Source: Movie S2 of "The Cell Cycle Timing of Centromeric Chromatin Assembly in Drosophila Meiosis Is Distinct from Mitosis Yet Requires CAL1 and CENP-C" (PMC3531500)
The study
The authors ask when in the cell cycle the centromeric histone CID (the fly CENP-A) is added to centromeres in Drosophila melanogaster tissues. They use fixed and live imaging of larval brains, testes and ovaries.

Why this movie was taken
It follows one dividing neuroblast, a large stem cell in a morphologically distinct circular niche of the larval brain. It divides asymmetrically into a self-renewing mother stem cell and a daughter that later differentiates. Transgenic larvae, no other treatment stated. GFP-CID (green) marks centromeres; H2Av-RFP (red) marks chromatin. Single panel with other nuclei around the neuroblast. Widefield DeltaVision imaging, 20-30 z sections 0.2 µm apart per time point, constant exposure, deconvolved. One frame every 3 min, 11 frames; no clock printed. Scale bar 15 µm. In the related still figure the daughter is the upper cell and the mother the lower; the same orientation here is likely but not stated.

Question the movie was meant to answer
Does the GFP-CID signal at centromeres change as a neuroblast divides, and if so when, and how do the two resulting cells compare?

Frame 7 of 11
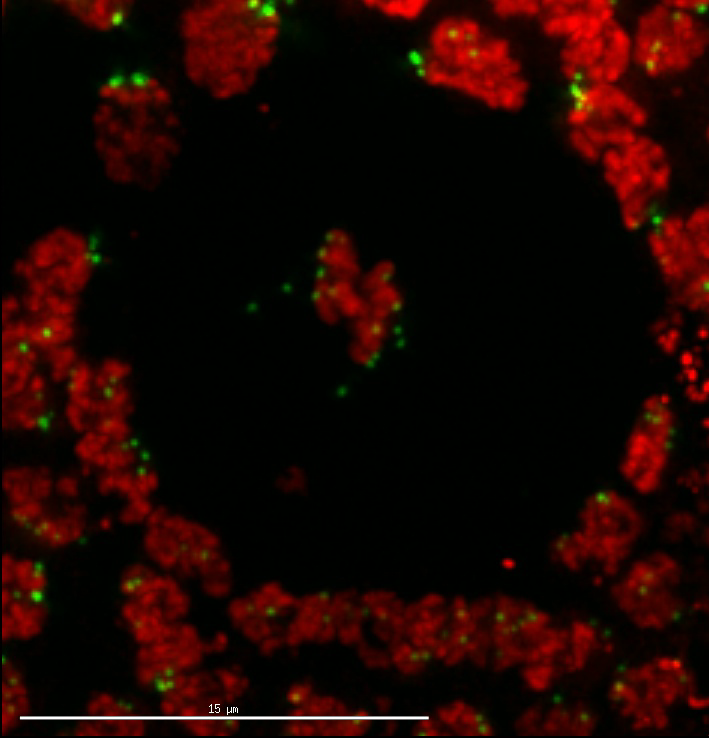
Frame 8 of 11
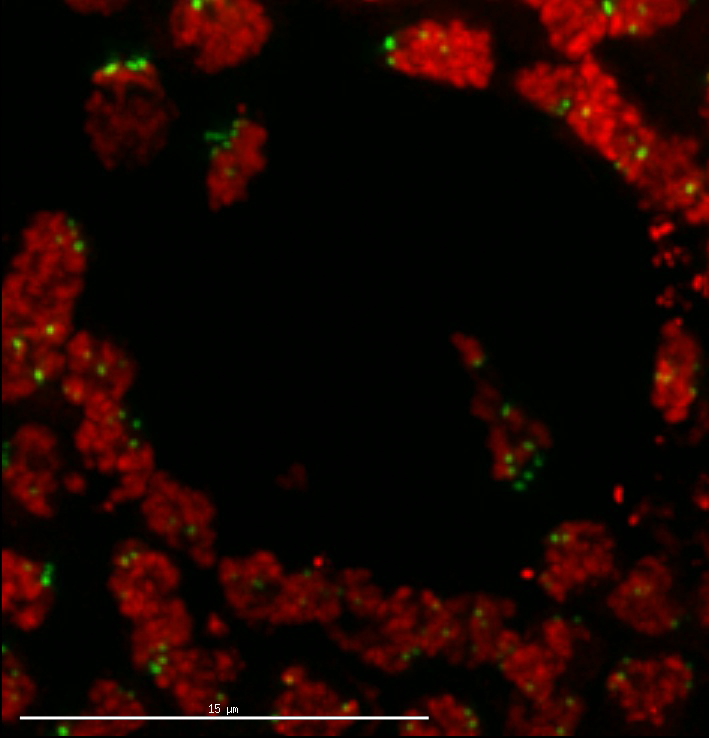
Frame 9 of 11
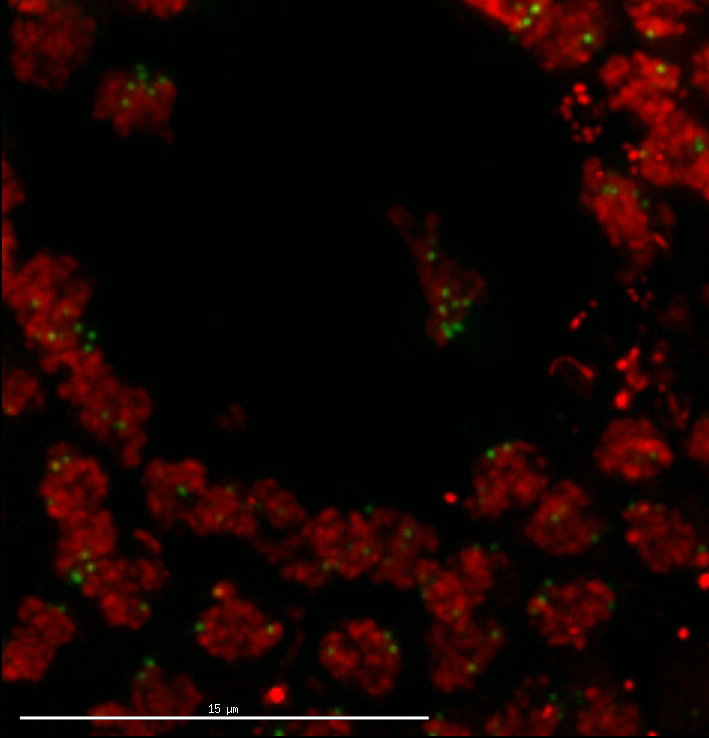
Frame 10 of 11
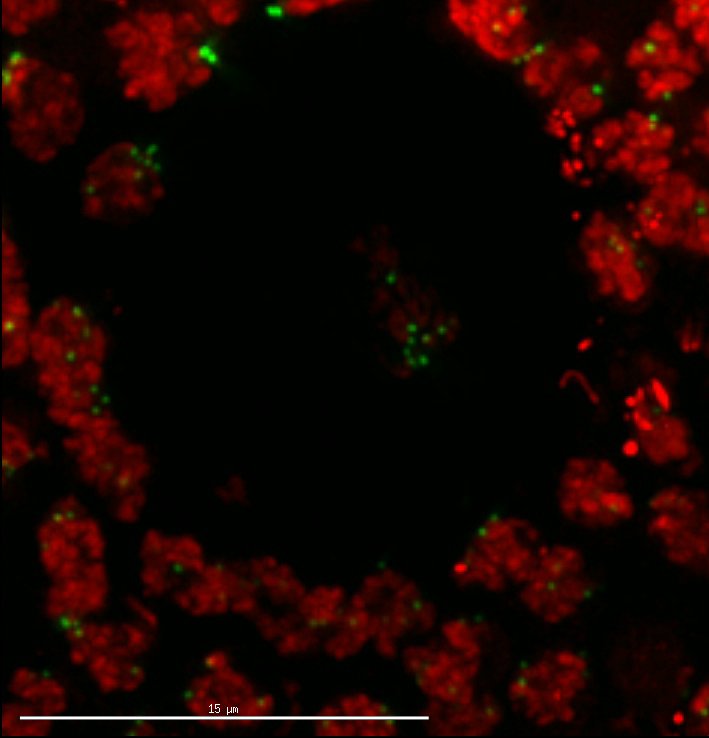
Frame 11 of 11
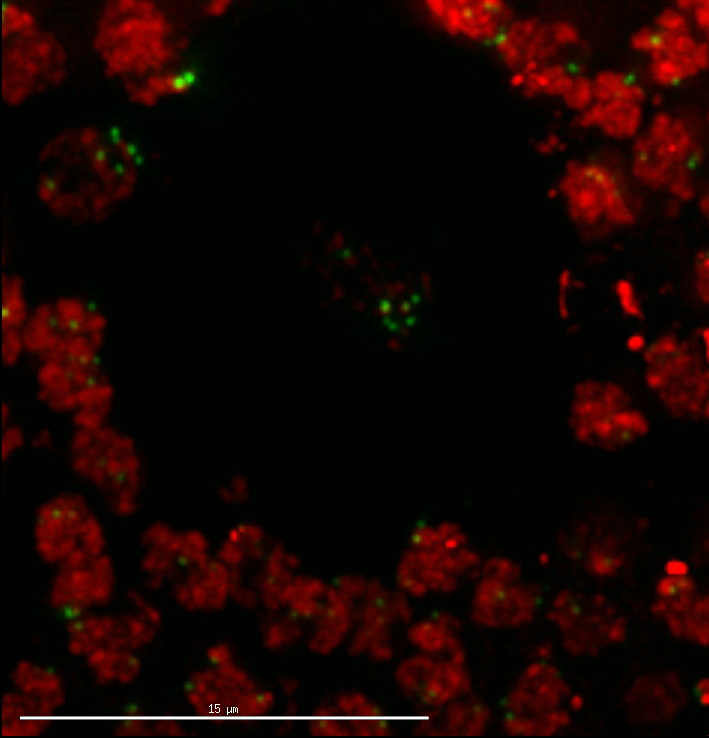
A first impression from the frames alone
H2Av and CID signals appear skewed in opposite directions between sisters, starting before nuclear swelling. Seen: the probable mother's H2Av-RFP is already dimmer than the daughter's at frames 8-9, while both sets are still condensed. Its GFP-CID spots are nonetheless as bright or brighter. The two lobes looked similar in H2Av at frame 7. Known: asymmetric inheritance of old and new histones, including CID, has been reported in some fly stem cells. Unequal nuclear growth explains late mother dimming, but less well at late anaphase. Inference: a simple focus difference should dim both markers together, so the opposite skew hints at a real difference in chromatin compaction or H2Av content. The CID difference has gone by frame 11, and H2Av and CID need not share one focal plane in an elongated set.

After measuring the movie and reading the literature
Stem-cell sister chromatin dims soon after splitting
In the one dividing fly neural stem cell filmed, the stem cell's chromosomes look dimmer in a general histone marker soon after they separate from the daughter's, which fits the already published unpacking of DNA in the larger sister, while the slightly brighter centromere marker is the source paper's own result.

The tests that would settle this cannot be run here: there is one neuroblast, already flattened to a display image, with no DNA dye, z-stack or nuclear-envelope marker. What follows applies to that one division.

When a fly neuroblast divides, one chromosome set stays in the large stem cell and the other enters a small daughter. The first reader saw the mother's set dim in H2Av while its centromeres stayed bright in CID, and suggested a difference in compaction or histone content.

The dimming is there. At frame 7 the two lobes have the same mean H2Av wherever the dividing line is placed (0.97-1.01). At frames 8 and 9 the mother has 0.63-0.76 and 0.71-0.73 of the daughter's mean, depending on threshold. Sister sets in one nonstem and one meiotic division give 0.76-1.02. Summed signal is less clear: 0.85 at low threshold, inside the control range of 0.73-0.95, but as low as 0.65 at high threshold. Spreading over a larger area is only part of it, because equal numbers of brightest pixels also give 0.71-0.84. By frame 11 the mother is sparse speckle above a black floor, so the late sums understate it.

The CID skew is weaker. Total CID in mother over daughter is 1.23, 1.74, 1.39 and 1.00 over frames 8-11, but spots differ significantly in none of four frames, and at frame 9 nuclei beside the daughter dim too. The direction agrees with the paper, which reports earlier loading in the mother in five of five movies, shows this division in Fig S1B and draws it in Fig 8.

For H2Av there is a published account. Roubinet and colleagues report His2A weakening in the neuroblast nucleus from anaphase/telophase as its genome decondenses into a larger compartment; volumes already differ about 4.5-fold at sealing, about 200 s after anaphase onset, and summed DAPI stays equal. At 3 min per frame, frame 8 is near that time, so 'before nuclear swelling' is not established. That this is the cause in this cell is inference.

The opposite skews need no shared cause: unpacking dilutes a diffuse marker but not a spot, and the mother's spots gain CID earlier. The argument against focus as sole cause is fair, but it does not favour unequal histone content, which remains untested and unlikely. I judge the dimming real, most likely ordinary in cause, and already known.

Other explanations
Depth or focus. For: frame 9 dims the upper field, including D's CID. Against: at frame 8 M is dim in H2Av but not in CID, and 8 foci are resolved in M, 15-16 at metaphase/anaphase, as a projection would give. The sets could still sit at different depths for red. About 0.1 as main cause of the H2Av dimming; likely contributes to the CID ratio at frame 9.
Display clipping and maximum projection. For: background is exactly 0; sum ratios depend on threshold (frame 10: 0.62 at T=5, 0.09 at T=40). Against as sole cause: equal-area bright pixels, well above the floor, are also dimmer. Contributory at frames 10-11.
Ordinary sister-to-sister scatter in projections. For: control sums 0.73-0.95 and means down to 0.76. Against: the neuroblast mean falls below nearly all control values in both frames; only 2 control divisions. Not excluded for the sum.
Bleaching: acts on both sisters; rejected.
Unequal H2Av content. For: dimmer brightest pixels. Against: equal mean at frame 7, published equal DAPI and symmetric H3K4me2 until late anaphase/early telophase, neither of which measures H2Av. About 0.04.
Unequal CID inheritance rather than earlier loading: equal by frame 11 and no significant focus difference; about 0.1 for the CID half, not separable here.

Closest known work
PMC8491657 (Roubinet 2021, opened) is nearest: His2A::RFP becomes weaker in the neuroblast than in the GMC nucleus, first visible in anaphase/telophase, plotted in their Fig 6B (n = 5; text and legend read, figure not viewed), attributed to decondensation. Same cell type, phase and direction; differs in using H2A rather than H2Av and in not measuring CID alongside.
PMC3531500 (source, opened): earlier CID loading in the mother.
PMC9485224 (opened): no significant CID difference between neuroblast and GMC chromatin in interphase/early prophase hybrids.
PMC8564616 (opened by keyword; no neuroblast passage) and PMC8136707 (abstract only): CENP-A asymmetry in germline stem cells.
PMC10328082 (abstract only): old/new H3 and H4 asymmetry in intestinal stem cells.
Left as new: only that both skews are visible together in one cell, with H2Av in place of H2A.

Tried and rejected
First boxes clipped the daughter at frame 9; redone. Threshold sweep with the same relative thresholds in neuroblast and controls weakened my first reading that the summed H2Av is near equal: it holds only at low thresholds. Moving the frame 7 dividing line showed only the mean, not the sum, is reliable there. Green totals for S1 frame 1 rejected because one sister's spots fell outside the box. Area spreading alone as the explanation was rejected by the equal-area test. Saturated upper-left foci not used as a bleaching reference.

